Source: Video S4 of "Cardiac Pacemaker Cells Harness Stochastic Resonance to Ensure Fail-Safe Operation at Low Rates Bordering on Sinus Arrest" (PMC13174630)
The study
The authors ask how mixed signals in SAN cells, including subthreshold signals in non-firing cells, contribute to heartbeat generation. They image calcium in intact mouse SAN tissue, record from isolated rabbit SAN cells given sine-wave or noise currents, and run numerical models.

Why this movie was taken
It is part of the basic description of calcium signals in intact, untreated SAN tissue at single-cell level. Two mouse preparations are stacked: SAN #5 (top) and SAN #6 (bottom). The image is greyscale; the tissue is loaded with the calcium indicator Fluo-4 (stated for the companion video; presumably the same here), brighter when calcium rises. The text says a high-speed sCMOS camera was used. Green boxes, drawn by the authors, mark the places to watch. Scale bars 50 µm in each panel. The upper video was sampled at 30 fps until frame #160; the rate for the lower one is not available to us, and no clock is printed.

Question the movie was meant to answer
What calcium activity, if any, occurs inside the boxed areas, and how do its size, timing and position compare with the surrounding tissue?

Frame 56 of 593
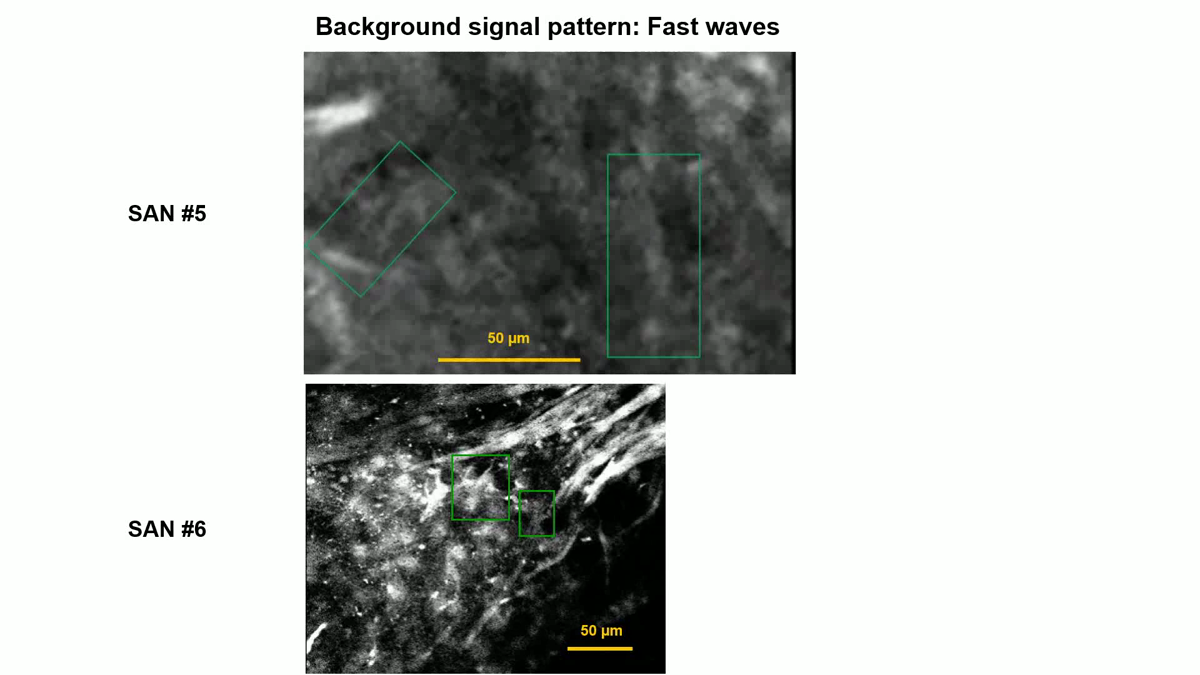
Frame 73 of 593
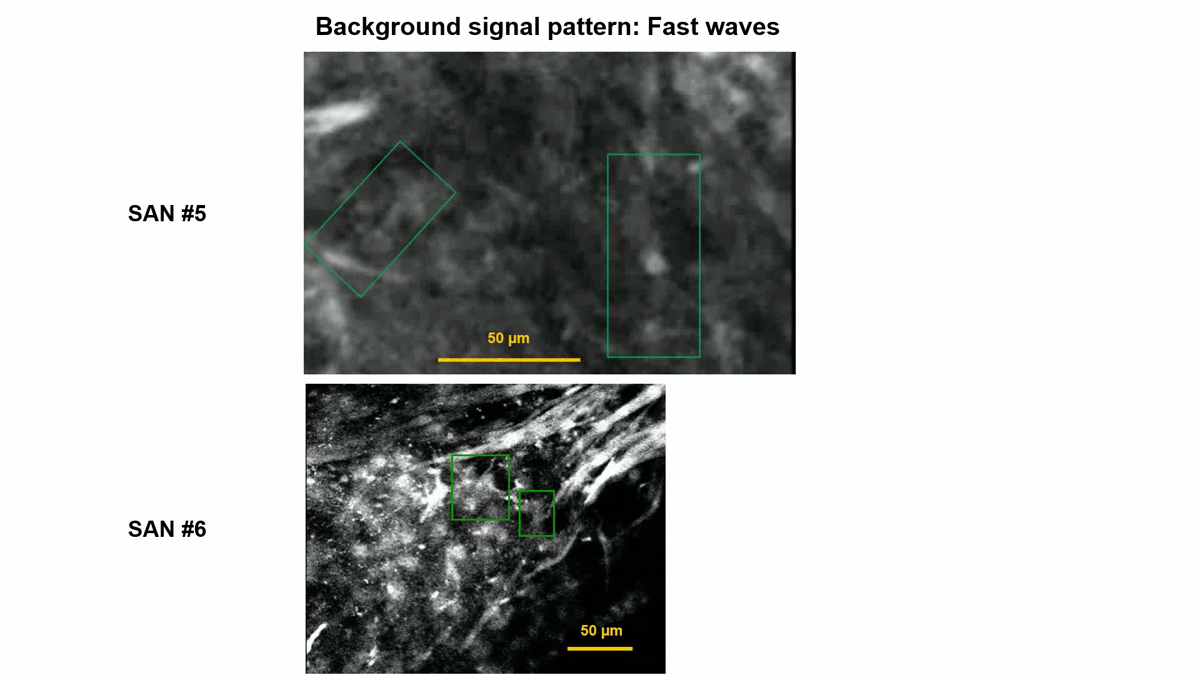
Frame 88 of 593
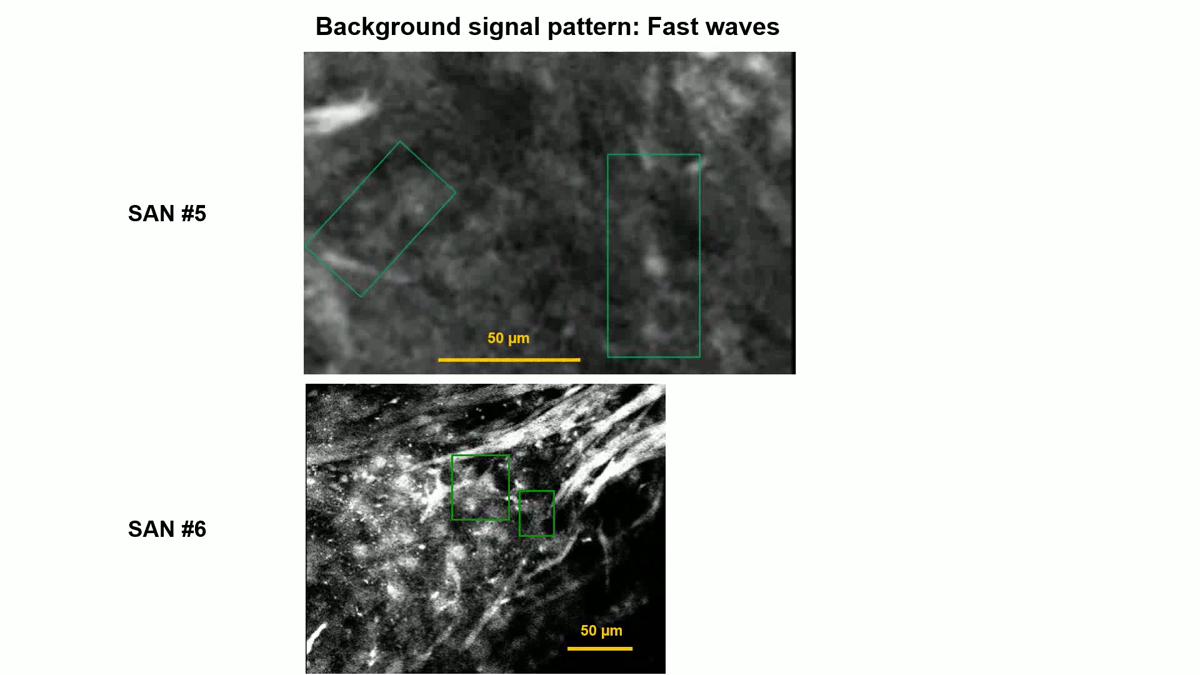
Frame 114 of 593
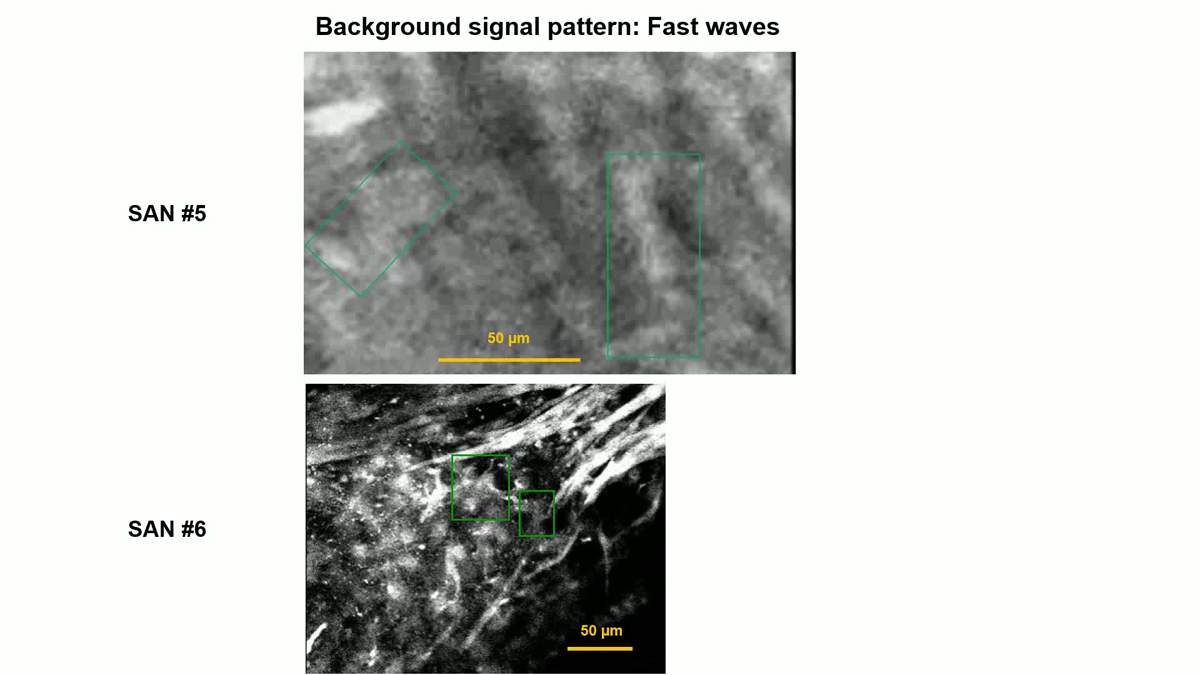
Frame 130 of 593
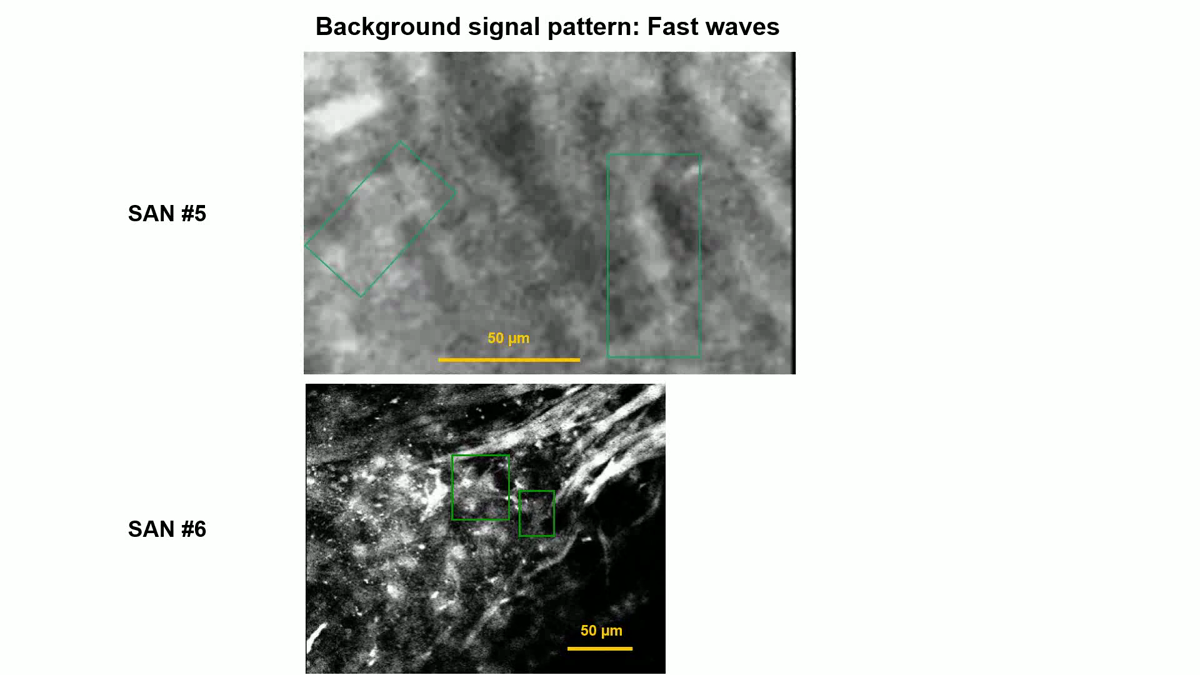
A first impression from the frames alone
A branched cell makes one slow, body-wide calcium event for every two tissue beats. Full events follow the beats near 41, 88, 133, 178, 221, 269, 314 and 359, while the beats between evoke none or only part of the cell. I counted 13 large events by the end of the movie. The rise takes about ten frames, compared with about three in the strands, and lights processes and hub in sequence. Two-to-one locking of an intracellular oscillator to the tissue is more specific than background activity unrelated to the beat. Long store or receptor recovery is one explanation; a slower oscillator entrained by the tissue is another.

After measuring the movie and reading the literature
Some heart pacemaker cells alternate on opposite beats
In mouse pacemaker tissue that beats evenly, the centre of one branched cell releases calcium only on every other beat, while small patches elsewhere in this and two other preparations alternate strong and weak beats, some on the odd beats and some on the even.

Decisive tests first: pacing at other rates and voltage from the same cell were not possible here, so the cause is untested.

The first reader saw a branched cell in SAN #6 that makes one large calcium event for every two tissue beats. For the cell's centre that is right. Over 24 beats, it rises 23 to 46 grey levels after each alternate beat and on average falls after the others, in 12 of 12 pairs. The count never slips, and each rise takes 9-13 frames against 3-4 in the strands. This is one cell in one preparation.

'Body-wide' is wrong. The right arm fires every 1.60 beats and the left arm every 1.69, both drifting through the beat. One cell may hold separate rhythms, or several cells may overlap. Its branched shape is unlike the spindle-shaped dormant cells the paper shows, but no marker tells its type.

Locking to the beat is firm only for the whole trace (p=0.001). The left hub alone reaches 0.16, or 0.014 if its late first event is dropped; the right hub and upper process do not reach significance. That late event followed the one long pause, which a recovery limit does not predict.

The better evidence lies around it. I chose alternating patches on the first half of the beats and tested them on the rest. In SAN #6, 11 of 11 kept their parity in every pair, 4 of one sign and 7 of the other, while the control strand did not alternate. In the two preparations of Video S3, 10 of 16 and 22 of 29 did so, with 2 clear failures in the first. SAN #5 shows none, but its few beats make the region test unusable. Patches are not counted cells.

The best reading is calcium alternans with the hub as its extreme, about 50%; an entrained slow oscillator is about 30% and a chance two-beat period about 15%.

The source paper boxes this cell as fast local release. I found no beat-parity analysis in the passages read, Figure 1 or Figures S1-S3. The nearest paper opened describes alternans with full failure and out-of-phase regions in paced atrial cells. What is left as new is its appearance in unpaced intact SAN. The main earlier SAN imaging paper could not be opened, so a prior report is possible.

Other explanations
1) Slow autonomous calcium-wave oscillator entrained 2:1: about 30%. For: slow rise, phase spread across the hub, drifting arms, late event after the pause. Against: patches that answer every beat also alternate. May differ only in degree.
2) Free-running oscillator with a period near two beats: about 15%. For: hub-left p=0.16 with all events, hub-right 0.26, upper process 0.56. Against: whole trace p=0.001, even against a free period of exactly two beats.
3) Several overlapping cells: about 40% for the arms (overlaps with the others); leaves the 2:1 hub standing.
4) Motion, focus or lighting artefact: about 3%. Strands do not alternate, both signs coexist, 11/11 also by a peak measure.
5) Non-myocyte: cannot tell; no marker. The branched shape is unlike the long spindle-shaped dormant cells of Figure S2.
6) Repeated frames: excluded for SAN #6; SAN #5 loops every 174 frames.

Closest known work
Nearest opened: PMC9855423 (passages): rabbit atrial Ca alternans, including full failure on every other beat, out-of-phase subcellular regions, release refractoriness. Left as new: unpaced intact SAN, patches of both signs, one 2:1 hub.
PMC7641277 (passages): intact mouse SAN Fluo-4; local Ca signals and waves in nonfiring cells, rare in wild type; no 2:1 or alternans in the passages read.
PMC13174630 (source, passages): same movie, no beat-parity analysis found.
PMC9780451 (passages): cells of different rates and rhythms, weak coupling; general heterogeneity.
PMC9665107 (Bychkov 2020): could not be opened; the likeliest place for a prior report, so none is excluded.
PMC3877395, PMC5655020 (abstract openings only): tissue-scale discordant alternans in ventricle or model.

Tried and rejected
Checks failed (memory, wrong axis). Frame looping: rejected for SAN #6. Beat light leaking into the cell: regressed out, events stay. Threshold crossing gives 13 whole-cell events because of a hub-right event near frame 292, so its free-run fit was not used. Earlier interval-shuffle locking test: whole p=0.003, hub-left 0.19, lower spot 0.09, hub-right 0.16, upper process 0.41; repeated against an exact two-beat period. By the peak measure SAN #1 keeps 13/16 and SAN #2 22/29. SAN #5: 0.02% of pixels over threshold, though 8-beat windows of SAN #6 still give 1.7-2.3%, so this counts mildly against a general claim. S1: 6 beats, null equals signal, discarded. Video S3 was decoded every second frame. Searches for SAN alternans found none.

